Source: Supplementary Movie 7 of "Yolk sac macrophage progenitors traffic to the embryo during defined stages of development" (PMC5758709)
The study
The authors use genetic fate mapping and intravital microscopy of living mouse yolk sacs and embryos to study where early macrophage progenitors are, what shape they have and how they behave at different embryonic ages.

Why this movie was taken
It is a higher-resolution follow-up to epifluorescence imaging. It is an intravital spinning disc confocal recording of the yolk sac of a Cx3cr1Cre:Rosa26mT/mG embryo at embryonic day 10.5, with no other treatment. Cells that express or have expressed Cx3cr1-driven Cre (pre-macrophages, macrophages and their progeny) make membrane GFP (green); the red Tomato of all other cells is not visible in the frames supplied. There is a single panel. White dashed lines are drawn on the image; the legend does not explain them, but they probably mark vessel borders. In the matching figure, blood flow runs from top to bottom. The printed clock runs from 0.00 to 19.78 s over 47 frames, about 0.43 s apart. Scale bar 20 µm.

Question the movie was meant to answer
What shapes do the GFP-labelled cells in and around a yolk sac vessel have, and how does each behave over time?

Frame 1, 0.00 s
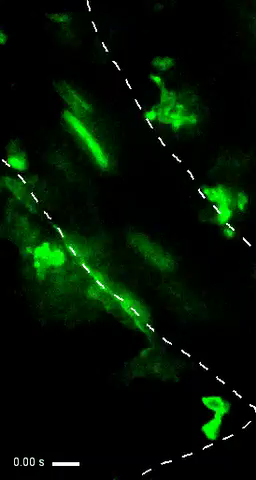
The yolk sac at E10.5 is both a blood-forming organ and a vascular bed. Its erythro-myeloid progenitors give rise to Cx3cr1-expressing pre-macrophages, some of which enter the circulation and, as known from other work, seed embryonic tissues, while others mature locally. Because Cre recombination is permanent, membrane GFP marks this lineage whether or not a cell still expresses Cx3cr1. The recording asks which labelled cells travel with the blood and which stay put, and how shape goes with each behaviour.

The vessel, probably the roughly 100 µm wide channel between the two long dashed borders, holds a few smooth streaks parallel to its axis. The brightest is about 50 µm long, far longer than a rounded blood cell, so it is probably a cell carried by flow and smeared during the exposure; a truly elongated cell on the wall would remain in the next frame. Outside or against the borders, labelled cells are irregular: one branches with short processes, others are lobed, and a two-lobed cell sits in the tissue wedge where the border turns back. These shapes suit resident macrophages. Fainter GFP follows the lower border, perhaps flattened or out-of-focus cells. One frame cannot yet establish movement.

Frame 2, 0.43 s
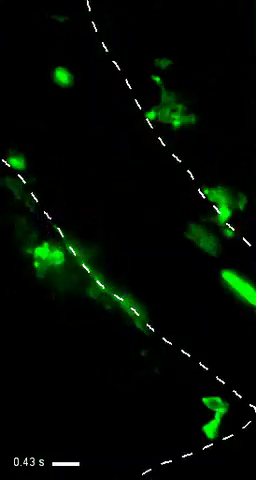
The blood is sweeping labelled cells through the lumen while the irregular cells hold their places. All the earlier streaks have left their positions, supporting the reading that they were flowing cells smeared during exposure. A bright streak now lies further along the vessel, beside a fainter, shorter one near the upper border. If the bright streak is the same cell, it covered roughly 160 µm in 0.43 s, nearly 400 µm/s, but these could equally be new arrivals.

A compact labelled cell, about 15 µm across, has also appeared upstream within the vessel. Because it is barely smeared while others streak, it is probably moving more slowly, perhaps near the vessel's roof or floor, or briefly held there; the next frame should tell. It also suggests that circulating cells of this lineage are rounded.

The branched, lobed and two-lobed cells keep their outlines, consistent with tissue residence or firm attachment. GFP along the lower border is weaker, but the sharply focused two-lobed cell dims too, so this is a field-wide drop in recorded brightness and says nothing about cell movement.

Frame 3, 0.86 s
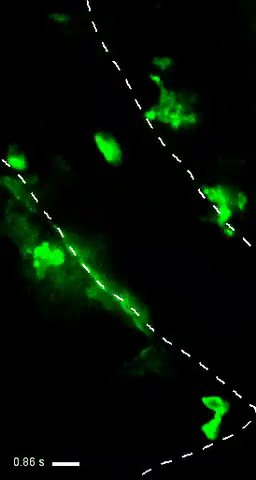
The flow is carrying rounded labelled cells through the lumen at different speeds. The compact cell has left its upstream position, and a similar but longer one, about 25 by 15 µm, now lies downstream with its long axis along the vessel. If this is the same cell, it covered roughly 60 µm in 0.43 s, about 140 µm/s, so it was not firmly held. That is well below the earlier, uncertain 400 µm/s; the cell may lie in slower flow near the vessel's roof or floor, or flow may vary with the heartbeat. Its elongation is probably mostly motion smear. Both cells farther downstream have been swept out.

Another compact cell, against the upstream part of the lower border, has not moved, so roundness alone does not identify a circulating cell; it may be adherent or just outside the lumen. The branched, lobed and two-lobed cells also stay put. GFP beside the lower border looks broader and brighter, but the sharp resident-looking cells brighten with it and do not shift, so the whole field became brighter and the border cells need not have changed.

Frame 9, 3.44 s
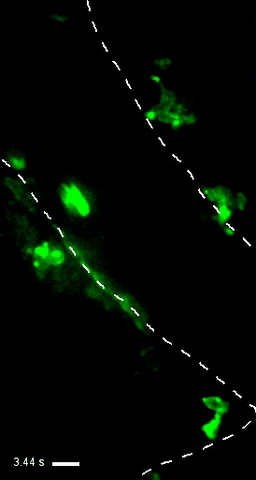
The blood keeps bringing labelled cells through singly, and they never stop in view. The cell from the last note travels on, about 80 µm and then 60 µm or more per 0.43 s, leaving by 1.72 s. Its steady 140-190 µm/s supports treating it as one cell. A streak about 50 µm long at 2.15 s, if it reappears at the downstream edge next, made roughly 450 µm/s. A less smeared follower made about 325 µm/s, and the current cell, about 25 by 17 µm, entered beside the lower border and moved near 150 µm/s. Faster cells tend to look longer, so the streaks are rounded cells blurred by flow. Speed differences could reflect position across the flow, the heartbeat, or both.

The branched, lobed and two-lobed cells and the compact border cell hold position, anchored against or outside the stream. Most dim together now, probably a focus or signal change. A small GFP spot appeared beyond the wedge from 3.01 s, perhaps a slower cell in a neighbouring vessel.

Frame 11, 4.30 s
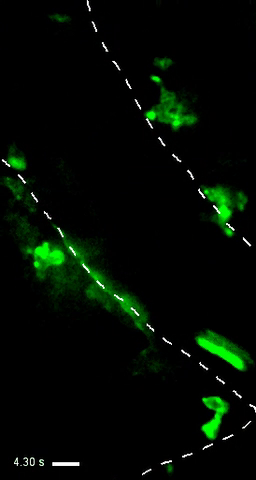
The bloodstream now appears to show one labelled cell both rounded and streaked, which strengthens the case that the streaks are blurred round cells. The cell upstream in the last note probably travels about 70 µm to mid-vessel by 3.87 s, where it is nearly round, roughly 20 µm across. It then covers about 85 µm and is a streak about 45 µm long by 4.30 s. Those averages, near 160 and 200 µm/s, differ too little to explain the change in shape easily. The flow was therefore probably pulsing with the heartbeat, with one exposure catching a slow phase and the next a fast one; a different, newly arrived cell remains possible.

The branched, lobed, two-lobed and compact border cells again hold place and outline as the labelled cell passes. Beyond the wedge, the small GFP spot lies about 12 µm from its earlier position, consistent with a slower cell in a neighbouring vessel, though a second cell could have replaced it.

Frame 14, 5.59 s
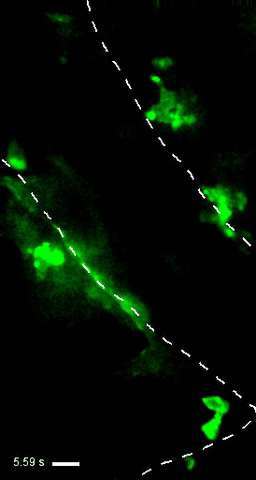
The bloodstream has cleared the last bright labelled cell and runs without another for about a second. The streak is gone by 4.73 s, and only very faint patches appear in mid-lumen at 5.16 and 5.59 s, perhaps labelled cells passing out of focus. Labelled cells are therefore a sparse, irregular part of the traffic; unlabelled blood cells would be invisible here.

The lobed macrophage briefly has company on its lumen side: a blurred GFP patch about 17 by 13 µm abuts it at 5.16 s and shrinks by 5.59 s to the faint stub visible there earlier. A labelled cell probably brushed past out of focus, although a process of the macrophage itself could have swung into view.

Beyond the wedge, the small GFP-labelled object moves along the border toward the wedge tip: about 12 µm by 4.73 s, a few more by 5.16 s, then almost nothing. If it is one cell, its initial speed of nearly 30 µm/s is far too fast for crawling, so weak flow probably carried it in a neighbouring vessel before it slowed or caught on the wall.

The branched, lobed, two-lobed and compact border cells stay anchored. The haze along the lower border brightens together with these cells, as a field-wide brightness change would produce.

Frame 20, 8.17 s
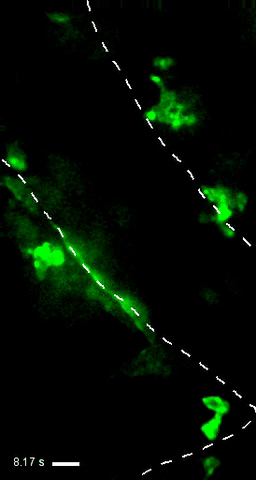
The blood still carries no bright, whole labelled cell through the lumen, but a small, dim GFP object drifts by near the upper border. A spot upstream at 5.59 s probably becomes a thin streak about 30 µm on at 6.02 s, then a longer, fainter one a similar distance farther at 6.45 s, before vanishing. At 70-80 µm/s it is slower than the bright cells, as expected near a wall. It may be a labelled cell fragment, or the edge of a cell grazing the focal plane.

Beyond the wedge, the small cell stays until 6.45 s as a crescent with a faint wisp behind it, shifts about 11 µm toward the wedge tip by 6.88 s, then creeps a few more. It now shows a rounded head and a thin tail, about 12 µm long at 6.88 s, trailing back and away from the border. The tail persists while the cell barely moves, so it is not motion smear. It may be a trailing process or a membrane tether holding the cell against weak flow; in neutrophils, flow draws out tethers of 2-30 µm (PMC4928115). A second cell behind it is also possible.

The branched, lobed, two-lobed and compact border cells remain anchored with unchanged outlines.

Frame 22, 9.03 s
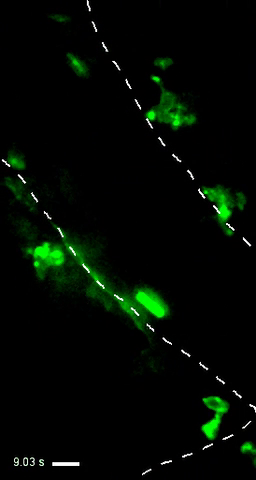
The bloodstream resumes carrying bright labelled cells after a gap of nearly four seconds. A streak about 37 µm long lies beside the compact border cell at 8.60 s, and a shorter one lies about 120 µm downstream by 9.03 s. If they are one cell, it averaged about 285 µm/s. The shorter smear suggests it was slowing, from pulsatile flow or from drifting nearer the lower wall. A dimmer object, about 20 by 10 µm, has entered upstream.

Beyond the wedge, the small cell is released again. It rounds up and its tail largely disappears as it moves about 10 µm by 8.60 s, then about 20 µm more toward the tip, reaching the edge of view, where it is partly cut off. Speeding up to nearly 50 µm/s supports transport by intermittent flow rather than crawling, and losing the tail just as it jumps would fit a tether giving way. Its direction suggests that the neighbouring vessel joins the main one past the wedge.

The irregular and compact border cells stay anchored as the fast cell passes. A small, flattened GFP patch upstream, within the dashed borders, also stays put, perhaps a cell on the vessel's roof or floor. The border haze fades, as do the sharply focused cells, so the fading is field-wide.

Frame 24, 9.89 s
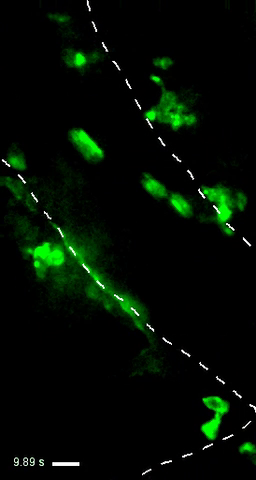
The bloodstream now delivers labelled cells in a cluster, so the earlier picture of cells passing only singly no longer holds. The bright cell near the lower wall covers about 70 µm by 9.46 s, slowing to roughly 160 µm/s, and has left by 9.89 s. Two cells appear near the upper border at 9.46 s, the leader probably being the dim object seen upstream. They advance 65-70 µm together, staying about 25 µm apart, so they were probably swept side by side in the same stream, although a loosely attached pair is possible. Their speed matches the departing cell's, suggesting a shared flow phase. A larger cell, about 35 µm long with smear, and a compact one follow; their links to a cell that entered at 9.46 s are ambiguous.

Beyond the wedge, the small cell has stopped again, fitting stop-and-go transport. The irregular cells, compact border cell and flattened upstream patch all stay anchored while the cluster passes.

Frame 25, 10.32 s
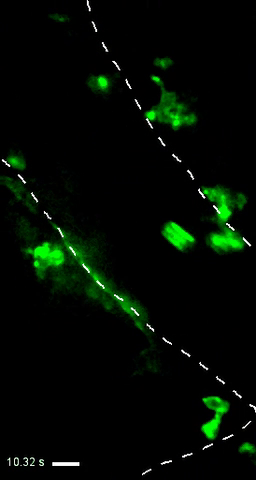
The bloodstream is carrying cluster cells at clearly different speeds within the same interval, so the heartbeat alone cannot explain the speed differences and position in the flow probably matters. The larger mid-lumen cell covers about 95 µm, near 220 µm/s. Of the pair, the trailing cell has probably reached the upper border beside the lobed cell, about 65 µm on at its earlier pace, while the leader has left; if this is instead the leader, it has slowed to about 100 µm/s. The compact cell behind advances only about 25 µm, near 55 µm/s, and is barely smeared, as expected near a wall, roof or floor.

The larger cell now shows parallel stripes along its path, probably bright GFP-rich membrane spots or folds drawn out by motion rather than true fibres.

The resident-looking cells and compact border cell stay anchored as these cells pass, and the small cell beyond the wedge remains stopped.

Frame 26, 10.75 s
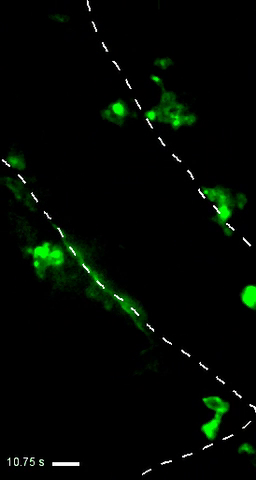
The same flow that smeared a labelled cell a moment ago now carries what is probably that cell in its true, rounded form. The larger, striped mid-lumen cell would have covered about 70 µm to reach the downstream edge of view, where a smooth cell about 17 µm across appears. Slowing from about 220 to 160 µm/s would shorten the smear, and loss of the stripes fits membrane detail drawn out by motion. The cell beside the lobed macrophage has left, so it was in transit; its closeness there was no sign of attachment.

The compact cell advances another 24 µm or so, again near 55 µm/s. This steady pace, while its neighbour probably slows, suggests a slow layer near a wall, roof or floor rather than a brief pause. It shows a bright spot within a dimmer body, perhaps concentrated membrane.

It passes near the branched cell without visibly stopping. The resident-looking cells stay anchored, and the small cell beyond the wedge remains essentially stopped.

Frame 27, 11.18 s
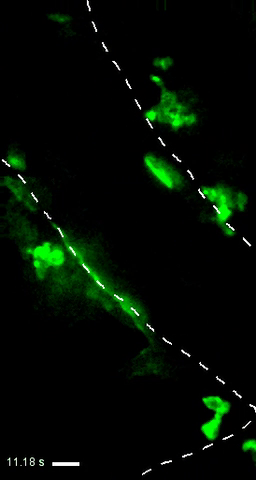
The slow compact cell has probably been released into faster flow, so my suggestion that it was in a steadily slow layer needs softening. If the cell now upstream of the lobed macrophage is the same one, it covered nearly 60 µm, about 135 µm/s against 55 before. It may have drifted off the wall, roof or floor, or a stronger pulse may have reached it; a newly arrived cell is also possible.

The cell's bright membrane spot now appears as a stripe about 30 µm long within a dimmer body, supporting the idea that flow draws out surface detail into stripes. The bright region has also switched from the side facing the upper border to the opposite side, so the cell may be tumbling in shear, as a free cell would.

The rounded fast cell has left. The irregular cells and compact border cell stay anchored while they and the lower-border haze brighten together, a field-wide change. Beyond the wedge, the small cell shifts only about 4 µm.

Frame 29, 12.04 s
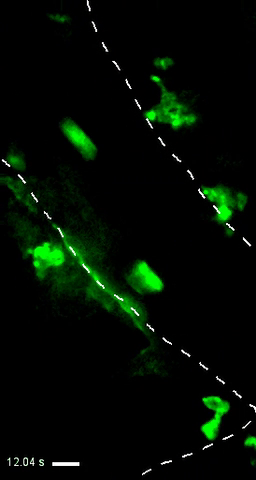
The bloodstream keeps accelerating the formerly slow compact cell, which supports its release into faster flow: it probably covers about 90 µm by 11.61 s, near 215 µm/s against 135 before, reaching the downstream edge, and is gone by 12.04 s.

Two more labelled cells follow. The first enters as a 40-45 µm streak with parallel stripes, then probably becomes the compact cell, about 25 by 18 µm, approaching the lower border. That would be roughly 120 µm at 280 µm/s, with the shorter smear suggesting it slowed near the wall, although another arrival is possible. Its bright membrane lies on one side. The cell entering behind it is still drawn out to about 40 µm. Because one exposure smears these cells differently, position in the flow probably contributes alongside the heartbeat.

The branched, lobed, two-lobed and compact border cells remain anchored. Beyond the wedge, the small cell shifts only about 3 µm, with a dim second spot now beside it.

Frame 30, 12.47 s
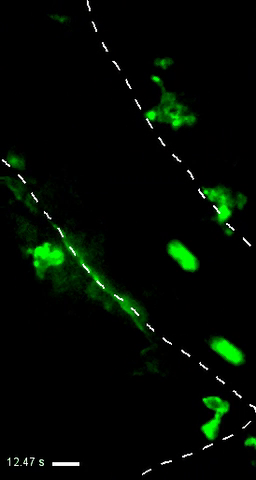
The bloodstream is closing the gap between the two labelled cells, supporting the idea that position across the flow sets part of their speed. If their order holds, the leading cell covers about 80 µm (near 190 µm/s), staying roughly 20 µm from the lower border. The follower covers almost 120 µm (near 275 µm/s) and is now nearer mid-lumen. Their spacing shrinks from about 115 to 80 µm over the same heartbeat phase, as expected if the leader is slowed near the wall.

Both now look like smooth capsules about 30 µm long. Smear reports speed only during the exposure, so their speeds were probably similar at that moment despite different averages. The follower's brightening and loss of the leader's one-sided bright membrane fit drift into focus or tumbling.

The irregular and compact border cells stay anchored, and the small cell beyond the wedge stays stopped. The lower-border haze fades slightly without displacement.

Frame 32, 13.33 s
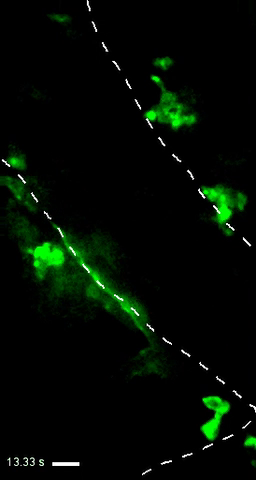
The bloodstream clears both labelled cells and, by 13.33 s, again carries no bright one in view, so the recent run of arrivals gives way to another pause. The leader has left by 12.90 s. The follower is then probably the small piece of a cell at the downstream edge, at least 70 µm on. This sets a minimum near 160 µm/s, so its earlier 275 µm/s can be neither confirmed nor ruled out. Neither cell stopped or changed course toward the wall.

Beside the lower border, a thin GFP-labelled strand joins the border to a fan-shaped patch in the tissue, suggesting a flattened cell with a process. The strand and fan have been there since the first frame, with the same shape, and show whenever the whole field is brighter; the cell has not spread and its link to the border is not new.

The branched, lobed, two-lobed and compact border cells remain anchored, as does the upstream flattened patch. The small cell beyond the wedge stays stopped.

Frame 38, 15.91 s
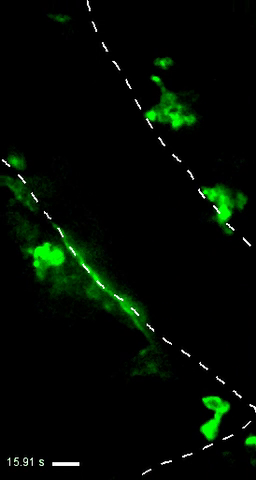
The bloodstream delivers and clears another pair of labelled cells, and their shared slowing points to the flow changing as a whole, alongside position in the flow. Before them, a faint streak about 50 µm long lies in the downstream mid-lumen at 13.76 s, probably a cell passing out of focus. A mass nearly 50 µm long upstream at 14.19 s probably resolves into two compact cells, 85-105 µm on, by 14.62 s (200-245 µm/s). Both then advance only about 50 µm, near 110 µm/s, keeping roughly 30 µm apart, and are gone by 15.91 s. A heartbeat pulse may be responsible, but at a reported embryonic rate of 1.5-2 Hz (PMC7403774) one frame interval spans most of a beat, so a slower fluctuation is also possible.

Beyond the wedge, another labelled cell enters by 14.19 s and moves toward the wedge tip, slowing from about 45 to 20 µm/s and nearly stopping by 15.48 s, partly in step with the pair. Little smeared, it shows a round outline about 13 µm across with a bright membrane rim, probably the true shape of circulating cells. By 15.91 s it has left or lost focus.

A blurred patch again touches the lobed macrophage's lumen side at 15.48 s only. The irregular and compact border cells, and the earlier small cell, hold position.

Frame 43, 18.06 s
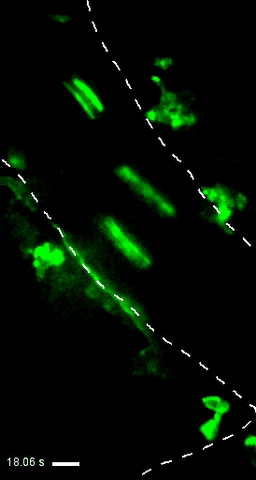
The flow nearly pauses, then surges, probably with the heartbeat, and the same cells probably look round in one phase and streaked in the next. A first labelled cell crosses near the lower wall, averaging about 285 and then 185 µm/s as the flow weakens, and has probably left by 17.63 s. At that moment two upstream cells are almost unsmeared, 11-14 µm across, one with a bright crescent of membrane. A small round GFP object, 8-10 µm across, near the downstream edge is unsmeared too, so the pause reaches both ends of the vessel. By 18.06 s two streaks over 50 µm long lie 100-110 µm farther on, still about 40 µm apart, so they are probably the upstream pair, swept along at 235-260 µm/s.

A third cell, drawn into two stripes only about 33 µm long, follows in the same exposure, so position or depth in the flow probably still matters. A faint, blurred patch in the upstream lumen from 16.34 to 17.20 s drifts only several micrometres and is gone by 17.63 s, probably an out-of-focus cell or cells moving slowly near the roof or floor.

The branched, lobed, two-lobed and compact border cells remain anchored through both phases. Beyond the wedge, the small cell also stays put despite the surge, suggesting wall attachment or a sheltered position.

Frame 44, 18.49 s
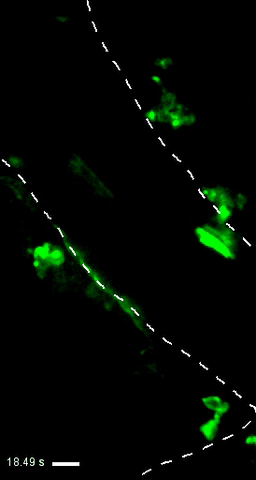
The pulse that swept the pair away has probably carried the striped cell through most of the vessel as well. A cell about 36 µm long, drawn into one broad bright stripe and a narrower dim one, now lies beside the lobed macrophage. If it is the third cell from the last note, it covered nearly 150 µm, averaging about 340 µm/s, and both cells ahead have left. Its smear is hardly longer than before, so the fastest flow may have fallen between exposures. Alternatively, it is the upper cell of the pair, slowed to about 150 µm/s, but its partner would then have needed about twice that speed to leave view. The brighter side has switched, as tumbling would produce.

Upstream, a very faint streak about 45 µm long suggests another cell passing out of focus. The lobed macrophage keeps its outline with the cell alongside; one frame cannot show contact. The other irregular and compact border cells remain anchored, and the small cell beyond the wedge stays put.

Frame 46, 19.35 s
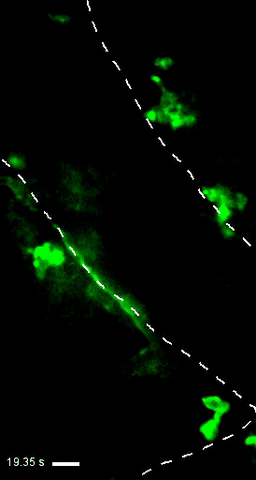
The bloodstream clears its last bright labelled cells by 19.35 s. The striped cell has left the lobed macrophage's side by 18.92 s, so it was passing rather than adhering. A new streak then lies at the downstream edge near mid-lumen. Its position lines up along the vessel with the faint upstream streak, about 150 µm back, so it is probably that cell, carried at roughly 350 µm/s and brought closer to focus; another arrival is possible.

With the cell gone, the lobed macrophage again shows the small rounded lobe it has had on the lumen side of the border since the start, so the lobe is not a new extension. It brightens about twofold at 19.35 s, more than the rest of the field, perhaps from a small movement of the lobe in depth.

A blurred GFP patch in the upstream lumen holds its place from 18.92 to 19.35 s, and another appears farther along, beside the lower border. Because no such patch was there at 17.63 s, these are more likely out-of-focus cells slowed near the roof or floor than permanent residents; two frames cannot show whether they adhere. The resident-looking cells and the small cell beyond the wedge remain anchored.

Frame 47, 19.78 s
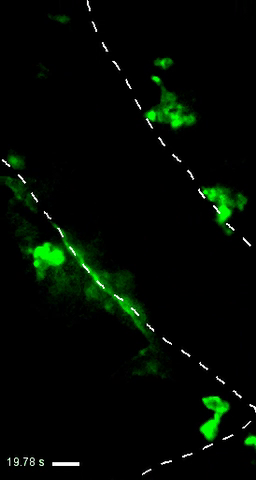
The bloodstream is probably still carrying labelled cells, but out of focus. The broad patch in the upstream lumen has gone after holding its place for only two frames, and the haze beside the lower border has faded, with a similar patch now about 35 µm downstream. If that is the same cell, it drifted near 80 µm/s, as expected close to the roof or floor; if it came from the upstream patch, it moved roughly twice as fast. Brief attachment and release is also possible. A faint speckled patch upstream may be another arrival.

The lobed macrophage's lumen-side lobe dims back to its earlier level without the cell body moving, so it neither grew nor retracted lastingly. The branched, lobed, two-lobed and compact border cells, the strand along the lower border and the small cell beyond the wedge end the recording in place. Over 20 s, then, rounded cells travelled while irregular cells stayed, although the compact border cell shows that roundness alone does not predict movement.

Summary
The yolk sac vessel holds two populations of the Cx3cr1-Cre lineage: sparse cells carried by blood and cells that stay in or beside the wall. Bright labelled cells crossed the lumen in bursts (0-4.3, 8.6-12.9, 14.2-15.5 and 16.3-18.9 s), separated by stretches with few or only out-of-focus ones. Most tracked speeds lay between 100 and 350 µm/s, though cell identity between frames is inferred. The flow probably pulses with the heartbeat: near 17.6 s three separate objects were almost unsmeared, and by 18.06 s two of them were probably the long streaks downstream. Reported embryonic rates of 1.5-2 Hz in culture (PMC7403774) to 200-250 per minute under anaesthesia (PMC5709407) put one beat near the 0.43 s frame interval, so distances between frames average much of a beat and smear is the better sign of pulsing. Position or depth across the flow also mattered, since cells moved at different speeds over the same interval (10.32 s).

The branched, lobed and two-lobed cells and the compact border cell kept their places to within about 0.2 µm. Haze and sharp cells brightened and dimmed together, so most apparent changes were field-wide. The compact border cell alone dimmed steadily, its bright area roughly halving, for an unknown reason. Beyond the wedge, a small cell moved in stops and starts until about 9 s, crept several micrometres, then held from about 12.5 s to the end, partly cut off by the edge of view.

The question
The movie answers partly: clearly for lumen cells versus irregular cells, less so for fate or exact location. Circulating labelled cells are compact and rounded, roughly 11-17 µm across when little smeared (10.75, 15.48, 17.63 s). Their elongated forms (0.00, 18.06 s) are probably motion smear. None bright in the main lumen was seen to arrest. Irregular cells, branched, lobed or two-lobed, remained in place (0.00 against 19.78 s), as did the flattened strand and fan along the lower border. The lobed macrophage kept a rounded lobe on the lumen side of the border, and blurred patches touched that side briefly (5.16, 15.48 s). In the study's companion recording with the endothelium labelled, a branched macrophage lies across the wall with processes in the lumen for over a minute, so the same arrangement is plausible here. Roundness alone does not predict travel: the compact border cell stayed. Twenty seconds cannot show slow crawling, extravasation or maturation, and without a vessel marker, inside and outside the wall remain uncertain.

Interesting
First, the small cell beyond the wedge had a thin tail while it was held (6.88-8.17 s), largely lost the tail as it jumped forward at up to about 50 µm/s (8.60-9.03 s), then held still even through the surge at 18.06 s. This could be tethering and early adhesion to endothelium, or lodging where flow is weak; in neutrophils, breaking a tether makes the cell jump forward (PMC4928115). Confidence is moderate that it stopped, low on the cause. Longer imaging with an endothelial label, a plasma tracer and adhesion-blocking antibodies would test it.

Second, several passing cells carried a bright membrane spot or crescent (17.63 s), which in one probable cell changed sides (10.75-11.18 s). This could be a membrane fold or uropod-like pole on a tumbling cell. Confidence is low to moderate, since successive views may show different cells. Faster volumetric imaging with a uropod marker such as CD44 would test it.

Third, labelled cells arrived in bursts, sometimes as pairs (9.46, 14.62, 17.63 s). They might be released together or loosely attached, but chance and focus could explain it. Confidence is low. Longer counts against a random model, with all blood cells labelled and heartbeat recorded, would test it.

